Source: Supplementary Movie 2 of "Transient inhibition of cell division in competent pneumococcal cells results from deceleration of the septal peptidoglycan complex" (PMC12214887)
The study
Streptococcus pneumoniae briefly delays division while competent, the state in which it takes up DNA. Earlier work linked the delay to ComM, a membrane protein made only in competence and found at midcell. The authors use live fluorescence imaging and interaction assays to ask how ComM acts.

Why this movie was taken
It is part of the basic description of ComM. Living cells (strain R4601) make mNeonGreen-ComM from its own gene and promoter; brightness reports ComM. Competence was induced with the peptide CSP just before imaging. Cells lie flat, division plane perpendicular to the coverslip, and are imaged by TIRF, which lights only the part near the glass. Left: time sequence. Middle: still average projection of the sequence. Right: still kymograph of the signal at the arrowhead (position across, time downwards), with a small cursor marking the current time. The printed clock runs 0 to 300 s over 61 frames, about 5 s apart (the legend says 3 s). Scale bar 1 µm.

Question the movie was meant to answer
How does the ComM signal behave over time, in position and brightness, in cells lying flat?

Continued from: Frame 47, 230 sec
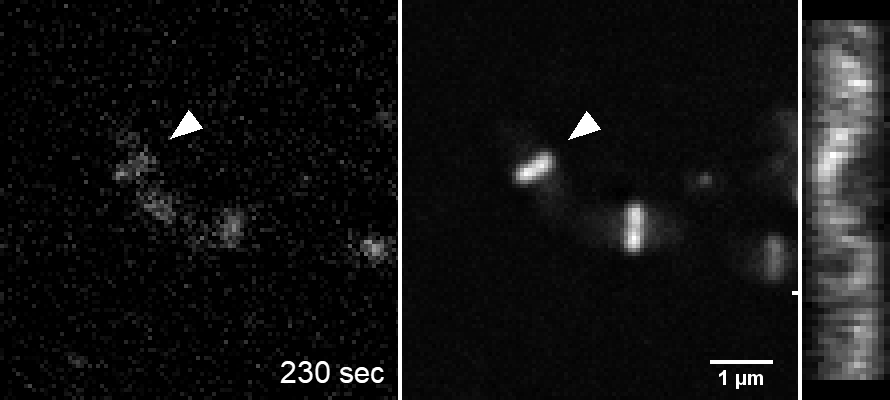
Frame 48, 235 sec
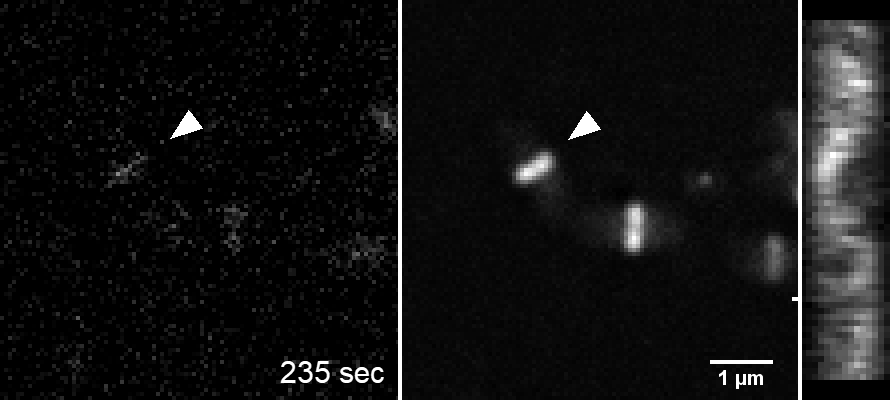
ComM becomes sparse at all three main division sites at once, unlike the out-of-step changes seen through most of the movie. Independent release at each site would rarely coincide within five seconds, so a brief focus change or slight lift from the glass is the likelier cause. However, faint ComM near the field's edge brightens slightly, so the loss is not uniform.

The remaining ComM still marks midcell. In the arrowed cell it forms a thin streak along the band, strongest at the end away from the arrowhead, while the patch about 0.7 µm away almost vanishes without any gain at midcell. Capture of that pool is therefore unsupported. In the next cell, ComM's central patch gives way to two weak concentrations about 0.4 µm apart, matching the recurring places, though close to noise.

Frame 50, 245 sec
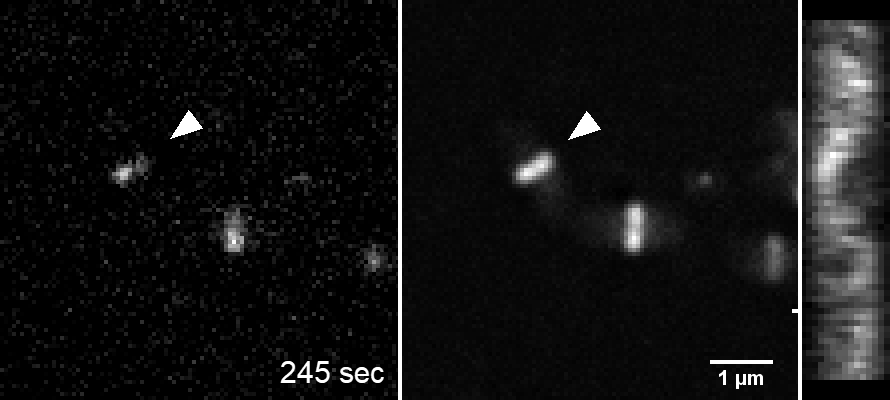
ComM returns to its division sites within ten seconds of the shared dip, with its positional pattern preserved. The arrowed and next cells regain signal by 240 s and the third site by 245 s. Such a coordinated rebound supports brief focus loss or lifting more than mass release and recapture, and is too fast for new ComM to be made and mature. The faint edge signal fades meanwhile, so the chain may have tilted.

In the next cell, ComM reappears at both recurring places, about 0.4 µm apart, confirming that the near-noise peaks at 235 s were probably real. The lower one brightens within about 0.05 µm while ComM tapers upward, again favouring a fixed binding place. In the arrowed cell, ComM changes from a streak into a compact spot at the end away from the arrowhead, with a weaker one about 0.35 µm away. That uneven gain suggests local capture on top of the recovery. ComM at the third site tightens from a diffuse patch into a midcell spot.

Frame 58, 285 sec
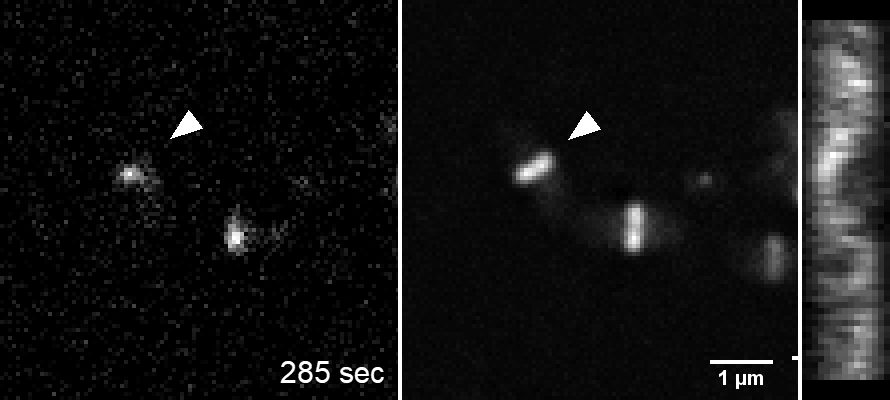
ComM stays enriched at one place in each of the two main division sites for 40 seconds, while protein elsewhere comes and goes. In the next cell, the lower spot holds within about 0.1 µm, though typical treadmilling could carry a cluster 1.2 µm. The upper place empties by 265 to 270 s, and ComM extends upward again by 280 s, so the two places lose and regain ComM differently. A haze beside the band at 265 s is gone by 270 s without brightening the spot, so capture from it is unsupported.

In the arrowed cell, ComM's far-end spot holds within about 0.05 µm to 270 s, spreads into a streak, and re-forms by 285 s about 0.1 µm toward the arrowhead, with faint ComM beside midcell. Exchange at a nearly fixed place fits better than steady transport.

The third site becomes diffuse, then is undetectable by 280 s as the others brighten. Local release or tilting, rather than shared focus loss, probably explains it.

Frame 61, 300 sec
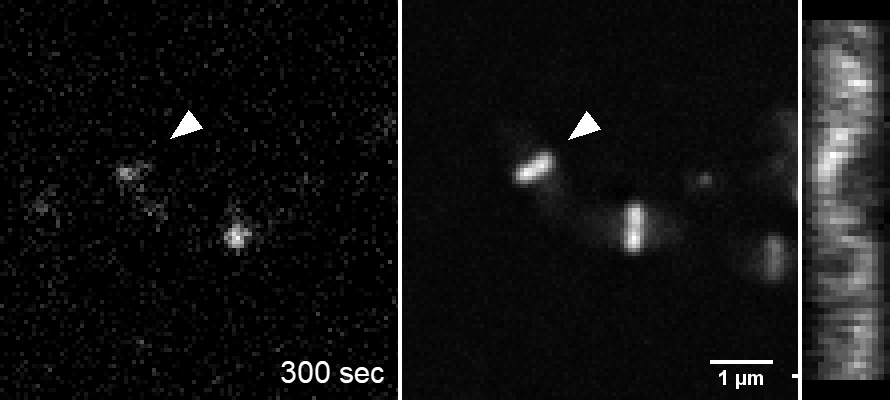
ComM remains held at one place in the next cell while the arrowed cell's enrichment loosens, so the movie ends with the two sites still changing independently. In the next cell, the lower spot dims and rounds up but stays within about 0.05 µm, whereas ComM at the upper place, about 0.4 µm away, shows at 290 s and is barely detectable afterwards.

In the arrowed cell, ComM spreads into a streak by 290 s, then thins. By 300 s a dim spot remains at the far end, with a faint patch about 0.7 µm away, resembling the one at 230 s. This is consistent with release into the membrane pool, but not traced.

Across five minutes, ComM's midcell position persists at the two main sites while its local density fluctuates. Two behaviours alternate: long holding at recurring places, and slow slides along the band, clearest in the arrowed cell from 90 to 125 s and in the next cell from 105 to 135 s. Total signal has also fallen to about a fifth of its start, probably mostly by bleaching. Brief capture by division proteins, some of them slowly moving, would explain this, though the binding partner is not shown here. If frames were really 3 s apart, as the legend says, the slides would be about 10 to 20 nm/s, closer to wall-synthase speed, and the holding times shorter.

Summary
Competent pneumococci place ComM, a membrane protein, at midcell, where FtsZ organises septal and peripheral wall synthesis. Earlier work links ComM to the division delay; this movie shows where it sits and moves, not how it acts. From 0 to 300 s, ComM keeps returning to narrow midcell bands about 0.7 µm long, while its density along them changes within seconds. In the arrowed cell, its peak passes from the arrowhead end to the far end between 25 and 50 s. A spot then creeps back toward the arrowhead from 90 to 125 s, breaks down by 135 to 140 s, and ComM later favours the far end, from about 190 to 210 s and again from 245 s. In the next cell, ComM repeatedly occupies two places about 0.4 µm apart, but from 105 to 135 s its peak slides from one to the other. Sparse ComM comes and goes beside the bands. The sites change independently, although shared dimming at 235 s was probably optical. Brief capture of membrane-diffusing ComM by division proteins, some of them slowly moving, probably explains most of this.

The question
The movie answers the question partly. Position is clear: ComM remains associated with midcell at the two main sites, and its average forms narrow bands across the cells. Brightness combines an overall decline with strong local swings. Total cell signal falls by about half in the first 25 s, most visibly off midcell, and to about a fifth by the end, when the third site is undetectable; bleaching is probably the main cause. The local gains (30, 95, 165 and 245 s) rise against that trend. ComM alternates between holding, as in the next cell's lower spot from 245 to 285 s, and slow movement: roughly 5 to 6 nm/s in the arrowed cell (90 to 125 s) and 13 nm/s in the next cell (105 to 135 s), in both cases better described by a moving spot than by two fixed ones. These are slower than published means for pneumococcal FtsZ, about 32 nm/s, and PBP2x, about 22 nm/s (PMC6386697), but would rise by two-thirds if frames were 3 s apart. The movie does not separate binding and release from movement around the hidden ring or local tilt, and only three sites are followed.

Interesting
First, ComM's peak slides slowly along the band in two cells (90 to 125 s and 105 to 135 s). In the companion movie of an upright cell, a ComM patch also creeps around the ring, at roughly 10 nm/s. ComM may therefore ride a slow wall-synthesis complex for part of the time. Confidence is moderate that the movement is real and low on its carrier, because uneven exchange can shift a spot's centre. Faster imaging of upright cells, with and without inhibitors of wall synthesis, would help.

Second, ComM returns to two places about 0.4 µm apart in the next cell (95, 140, 195 and 240 s). These may be groups of division proteins that bind it. I am moderately confident of the recurrence, since two fixed places describe most of 135 to 290 s better than a moving spot, but not of the cause: short bands limit resolution, and ring movement seen edge-on can linger at the ends. Two-colour TIRF with FtsZ or wall synthases, plus single-molecule tracking, would test this.

Third, ComM appears about 0.4 to 0.7 µm from midcell (195, 230 and 300 s), suggesting a mobile membrane pool. I am fairly confident it lies off midcell, but not that it feeds the bands. Photobleaching midcell or photoconverting the pool would test exchange.

